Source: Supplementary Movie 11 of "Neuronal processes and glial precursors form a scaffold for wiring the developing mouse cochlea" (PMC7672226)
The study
The authors use live imaging of cochlear explants and 3D reconstructions of fixed tissue to ask how spiral ganglion neurons (SGNs) extend their peripheral processes from the ganglion toward the organ of Corti, and how these processes behave in different cellular surroundings.

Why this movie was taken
It is one of several two-colour movies filming neurites and glial precursors together; this one is from behind the wavefront of outgrowth, not at its leading edge. The explant is from a ~E14-E14.5 Neurog1CreERT2; Ai14; PLP-GFP embryo, with no added treatment. Red is tdTomato in a sparse, random subset of SGNs, so unlabelled neurites may also be present. Green is PLP-GFP, marking glial precursors. Single panel, confocal, 60x oil lens; the methods give one image every 7-14 min. The printed clock is hh:mm and reads 08:10 in the last frame. No scale bar is seen in the frames checked, and the orientation is not stated.

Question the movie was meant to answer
How do SGN peripheral processes behave over time in relation to glial precursors in this region?

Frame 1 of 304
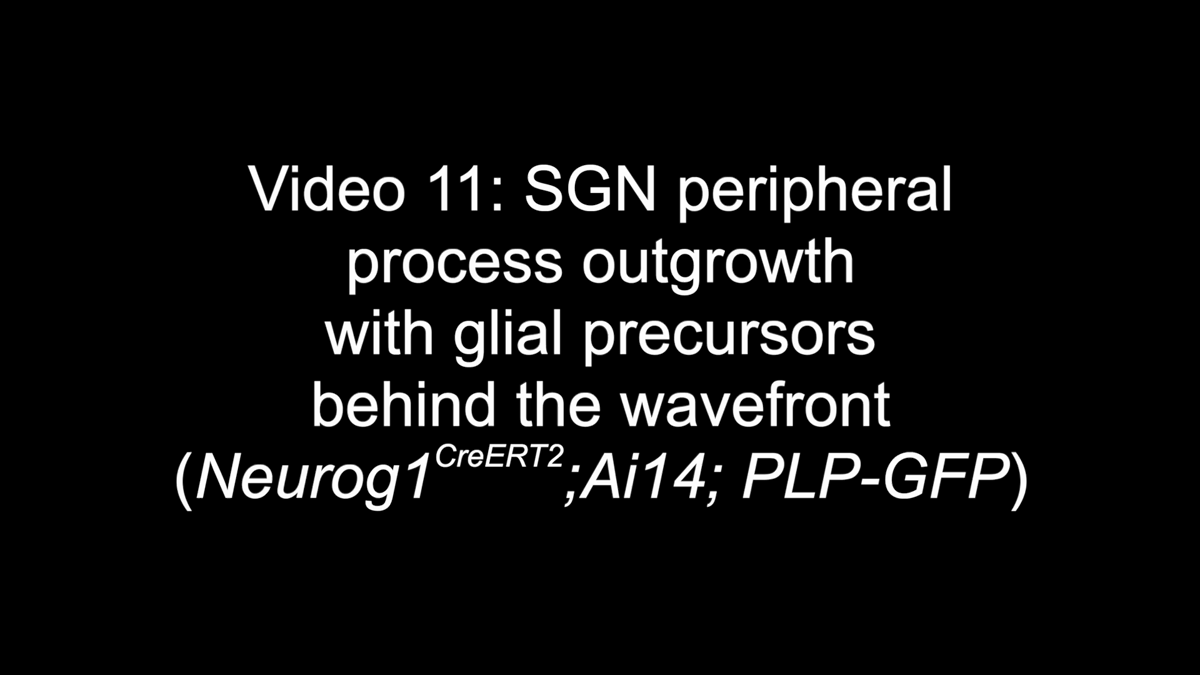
The system is the embryonic mouse cochlea at about E14-E14.5, while its sensory wiring is being laid down. Spiral ganglion neurons are bipolar: a central process runs to the brainstem, and a peripheral process crosses the mesenchyme to the future organ of Corti, where it will contact hair cells. Each peripheral process is steered by a growth cone, whose actin-driven protrusions and microtubule-filled shaft let it advance, pause, turn or retract according to adhesion and guidance cues. Glial precursors, which are neural crest-derived, share this territory and later give rise to the Schwann cells and satellite glia of the nerve. In other developing nerves, later-growing axons often follow earlier axons and glia, bundling into fascicles.

Here, tdTomato reports a sparse set of neurons, so single processes can be followed, while PLP-GFP reports the glial precursors. Behind the wavefront, a late process probably meets a path already occupied by glia and older neurites, many of them unlabelled. The test is whether it tracks along glia and grows more directly there; following an unlabelled neurite could look the same.

The movie opens on a title card naming the region and genotype, so no cells are visible and their starting state is still unknown.

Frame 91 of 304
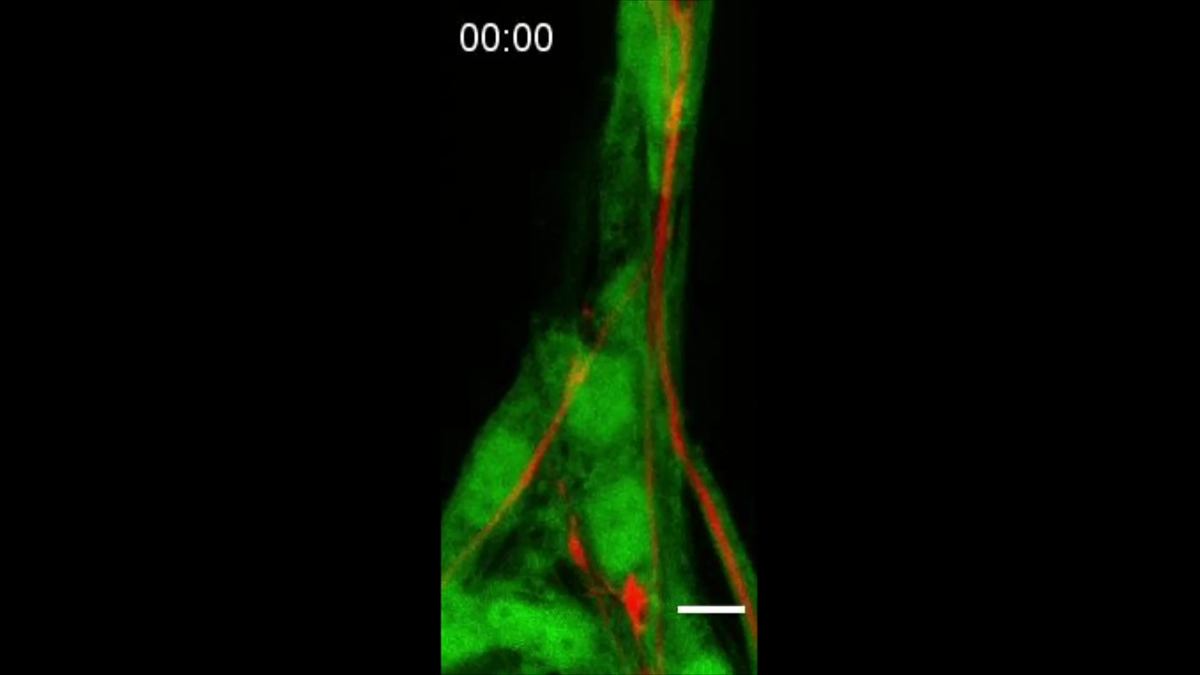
The first tissue view shows spiral ganglion neurites already sharing a path with glial precursors, as expected behind the wavefront. The PLP-GFP cells, some with plump bodies and others drawn out into thin strands, join into a branched scaffold. The long tdTomato processes lie along these cells, and separate routes converge on one narrow glia-lined strand. This is how a fascicle would be assembled: neurites held together by adhesion to one another and to glia, though unlabelled neurites may also line the path. Overlapping signals probably mean close apposition or stacking in depth, not one cell expressing both reporters.

Near the base of the junction, two compact tdTomato swellings bear fine projections, one reaching between glial bodies toward the strand. They may be growth cones of later processes, although varicosities or a passing neurite's thickened segment would look similar. This is time zero, so neither growth nor its direction is shown yet; steady advance of these tips along glia would support guided outgrowth.

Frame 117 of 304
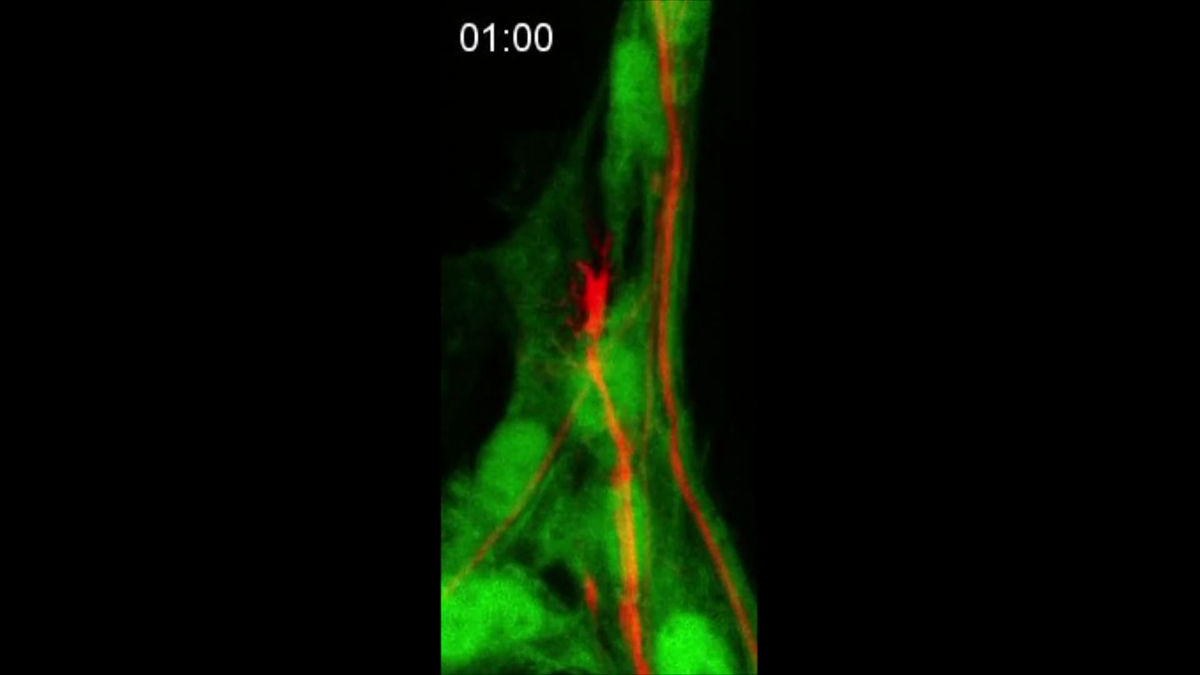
One spiral ganglion neuron has driven its growth cone straight through the glial territory. The swelling by the lower glial body was a growth cone, confirming that earlier guess: its tip advanced past two glial bodies in an hour, just over three cell-body lengths. It barely moved for 20 minutes, then surged more than one body length to the gap between them, fanned out and forked over the upper body by 00:50, and re-formed as a compact, filopodia-tipped cone beyond it.

Splaying and forking probably reflect actin-rich protrusions sampling several surfaces. Microtubules then likely invade one favoured branch, leaving a consolidated shaft with fine side projections. The cone contacted the oblique neurite but did not turn along it toward the main fascicle, so touching a neurite does not by itself dictate the route. A thin PLP-GFP sheet appears between the upper glial body and the strand by 00:50, just before the cone enters that space. Glia may therefore supply fresh substrate ahead of it, although a focal shift could add to this and unlabelled neurites could also provide the track.

The second swelling sent a projection toward the oblique neurite by 00:40, then lost it and slipped back, so advance is not uniform here.

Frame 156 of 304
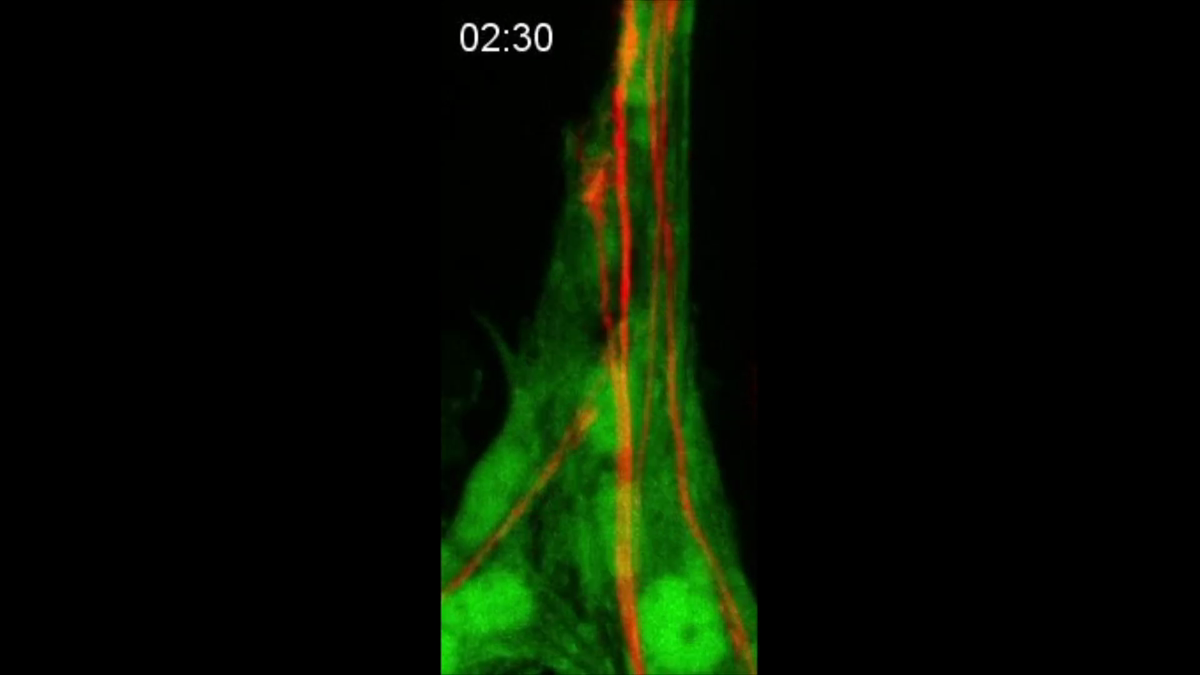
The lead neurite has finished crossing and joined the glia-lined strand, so its path merged with the fascicle by running straight rather than turning along the oblique neurite. Its cone splayed at 01:10 yet kept gaining about half a cell-body length every 10 minutes, stretched to the strand's glial body by 01:30, slowed and spread there at 01:40, then slid along that cell's flank and reached the field edge by about 02:00. The shaft behind it lost most side projections and straightened, probably through microtubule consolidation and tension. PLP-GFP membrane borders this route; it seems absent only under the brightest tdTomato, which hides dim GFP in this display. Continuous glial contact therefore remains possible, and unlabelled neurites could also have carried the cone.

A second cone now trails beside this shaft. It could be a follower or a branch; its origin is unresolved. A swelling also moved up the oblique neurite by 02:00, then stalled at the glial body, perhaps another follower.

The glial sheet has meanwhile narrowed toward the strand, so the glia are remodelling the path as neurites use it.

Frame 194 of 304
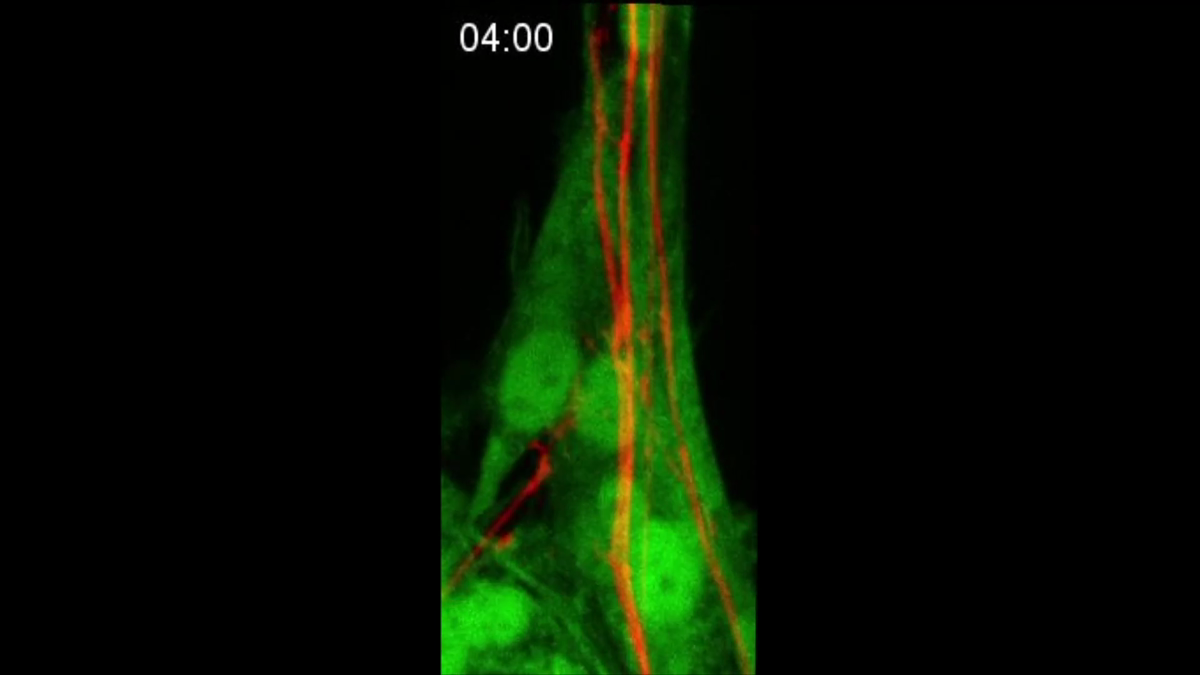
Later spiral ganglion processes are using the occupied path but choosing different tracks through it. The trailing cone beside the lead shaft paused and touched that shaft at about 03:10, then advanced along the glia-lined strand to the edge of the field.

A new cone climbed the neurite on the opposite flank, forked at 03:30, crossed to a neighbouring thin neurite by 03:40 and probably continued along it. This suggests labelled neurites can serve as substrates and that adhesion is loose enough to switch, although PLP-GFP glia lie beneath both.

The oblique neurite's swelling thinned onto the lead shaft by 03:10, but its far segment was gone by 03:30, probably by retraction, though breakage or a focal shift is possible. A forked cone, first seen near its base at 03:00, probed the neighbouring glial body, then reached between two glial bodies by 04:00.

That glial body moved about one body length toward the strand and rounded up, trailing a thin process: the glial precursor is advancing in the same direction as the neurites, so the scaffold itself moves.

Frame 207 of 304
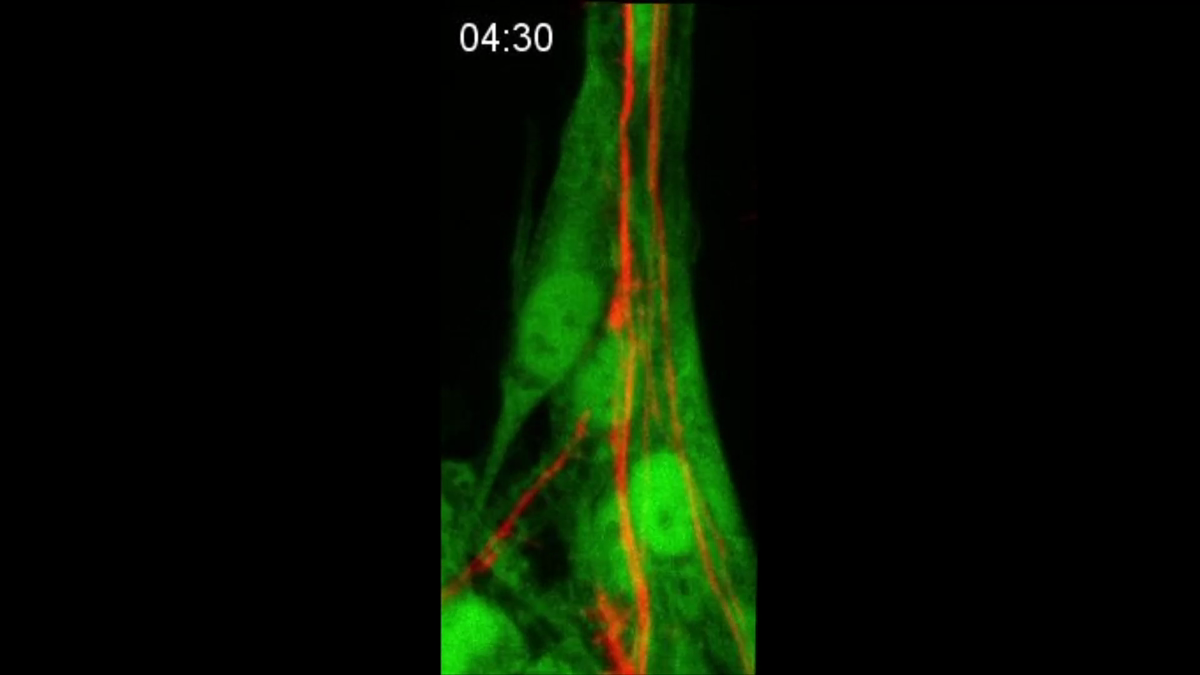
One spiral ganglion process has reversed: the trailing tdTomato neurite that had reached the edge of the field pulls back down the glia-lined strand. Its tip shortens steadily between 04:10 and 04:30 to a rounded bulb beside the lead shaft, which argues against a focal shift. It loses roughly three cell-body lengths in about 20 minutes, faster than the lead cone's average advance. Actomyosin contraction and microtubule loss probably drive this. Glial and axonal contact therefore does not guarantee continued growth. Whether it is a follower or a branch remains open, though it runs parallel to the shaft below the former split, favouring a separate neurite.

The lead shaft stays intact, and a new, splayed cone climbs beside its base by 04:30, so the path still recruits growth. The oblique cone reached the central glial body by 04:10, then lost its fork and stalled.

Two PLP-GFP precursors advance by half a body length or more toward the strand, the upper one with a tapered trailing process, so glial migration continues even as this neurite withdraws.

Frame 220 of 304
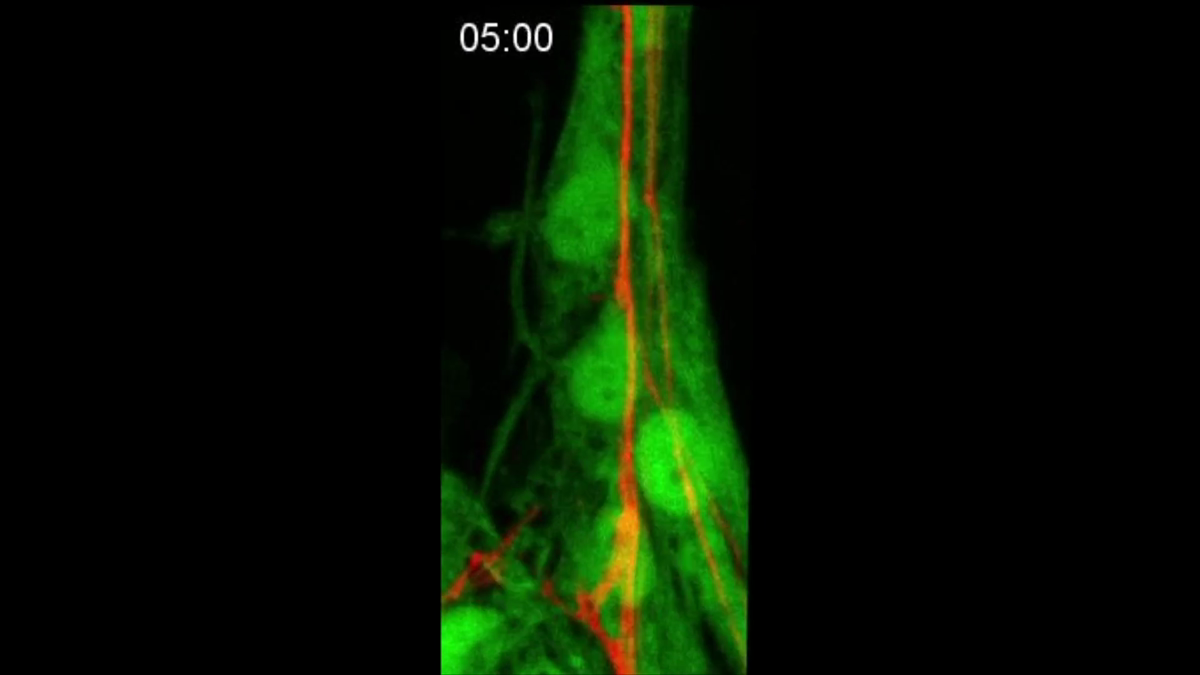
A new spiral ganglion growth cone has chosen between two routes by testing both. The splayed cone at the base of the lead shaft forked by 04:40, one arm reaching toward the oblique neurite and the other touching the shaft. By 04:50 the shaft-side arm had swollen along it, over the lower glial body, while the other arm had faded. The side arm is visible again at 05:00, so the choice is not final. Stronger adhesion to the shaft, the glia or both probably favours that arm.

The oblique process has moved from stalling to retracting about one cell-body length, and splays again near its base, so contact with the central glial body did not hold it. The other retraction bulb held its place at 04:40, then a smaller spot lay farther back at 04:50 and was gone by 05:00, so withdrawal probably continued. The process that left the opposite flank now runs onto the lead shaft, and a swelling with a fine side projection sits about half a body length ahead of this junction by 05:00. It is probably that process's growth cone, though the withdrawn tip re-adhering is possible.

The upper PLP-GFP precursor advances about one body length along the strand, drawing out its trailing process, and the body on the opposite flank moves about half that. The glia therefore keep migrating while neurites alternate between growth and withdrawal.

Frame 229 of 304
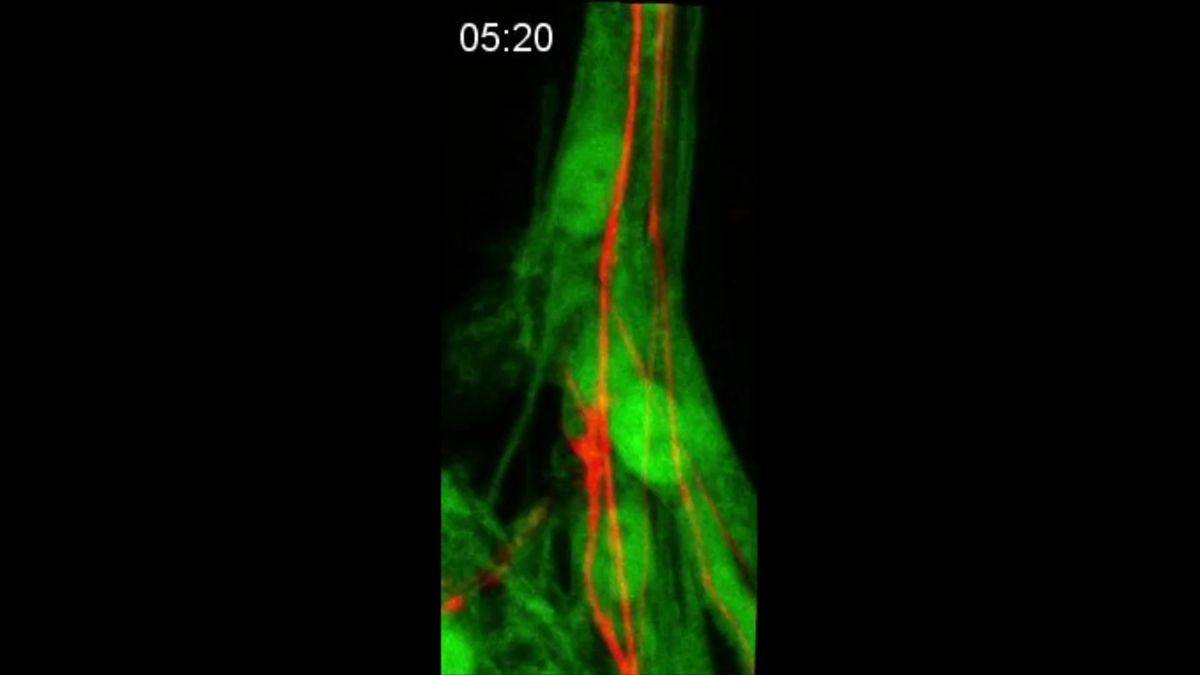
The new spiral ganglion growth cone follows the lead shaft's route, though it is still sampling other surfaces. Its side arm is gone by 05:10, while the shaft-side cone clears the lower glial body and splays in the gap beyond. By 05:20 it has gained about one cell-body length overall and spreads against the next PLP-GFP cell, sending a long projection along its flank and away from the shaft. Behind it, a smooth neurite bows away from the lead shaft before meeting it again, so continuous contact with that shaft is not needed; the glia beneath probably provide adhesion too.

The swelling on the lead shaft moved forward more than half a body length by 05:10, then lost its distinct form. Because the neurite from the opposite flank clearly joins the shaft just behind it, the swelling is probably that neurite's growth cone riding along the shaft; a re-adhered tip or a travelling varicosity would look similar.

The oblique process becomes beaded and dim without clearly shortening, through thinning or a focal shift. The upper glial precursor advances slightly and elongates, while the brighter one presses toward the central body, crowding the path.

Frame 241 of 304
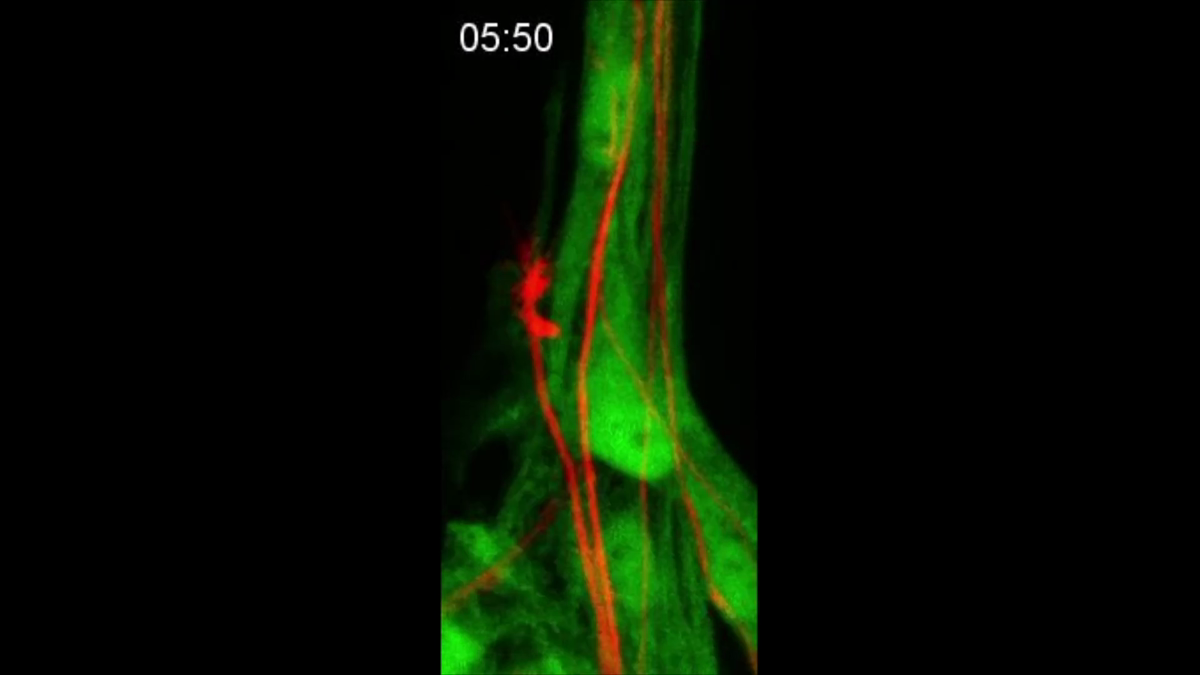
The new spiral ganglion growth cone leaves the lead shaft it had been following. By 05:30 it has swung sharply sideways beside the central PLP-GFP body and forked over faintly labelled glial membrane. By 05:40 it has turned forward and splayed at the strand's edge, then slows, elongating with fine forward filopodia beside a thin glial process by 05:50. Glial membrane probably offers competing adhesion, though an unlabelled neurite could too. The cone changes track yet keeps its overall heading, gaining about one and a half cell-body lengths.

Behind it, the sharp bend straightens, and the neurite draws close to the lead shaft near the base, consistent with cone traction and zippering.

A swelling on the lead shaft at 05:30 precedes a short hooked process that leaves the shaft over the upper glial body by 05:40. This is probably the growth cone of the neurite from the opposite flank, which had joined the shaft farther back, so a second process also quits the shaft for a glial surface; a branch of the shaft is possible. That precursor advances more than half a body length; the bright central one elongates forward. The oblique process persists, with little net growth.

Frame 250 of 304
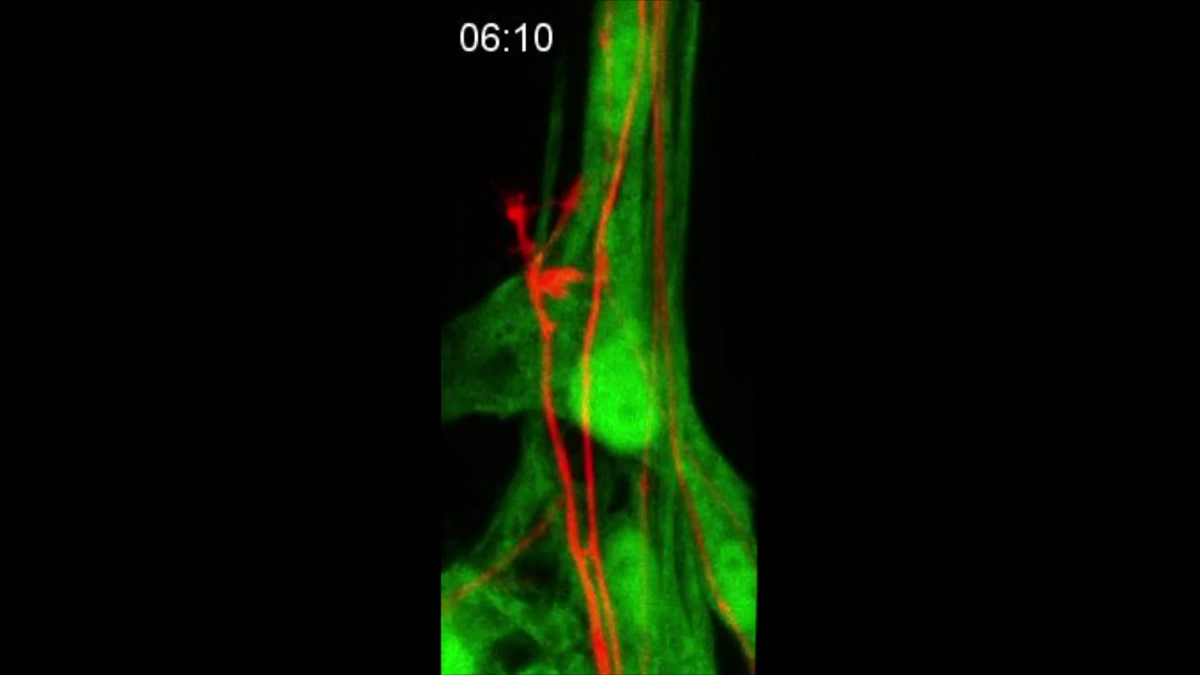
The leading spiral ganglion growth cone has stopped to sample its surroundings. It is compact at 06:00, but by 06:10 has split into three arms: one reaching away from the strand, one running obliquely to the strand's edge, and a splayed one nearly touching the lead shaft. Each arm probably holds its own actin-rich protrusive zone, with microtubules not yet stabilizing any of them, so the route remains open. The splayed arm offers a way back to the shaft it left.

A PLP-GFP glial precursor spreads a broad sheet to this branch point. Its fringed front at 06:00 has become a smoother, brighter edge by 06:10, supporting the idea that glial membrane contacted the cone, though a focal shift could add to the brightening.

The hooked process now extends as a thin, beaded line along the upper glial body, its bright tip nearing the field's edge by 06:00, consistent with a growth cone that has exchanged the lead shaft for the glial surface. The central precursor rounds up and advances about a quarter of a body length. The oblique process remains stalled.

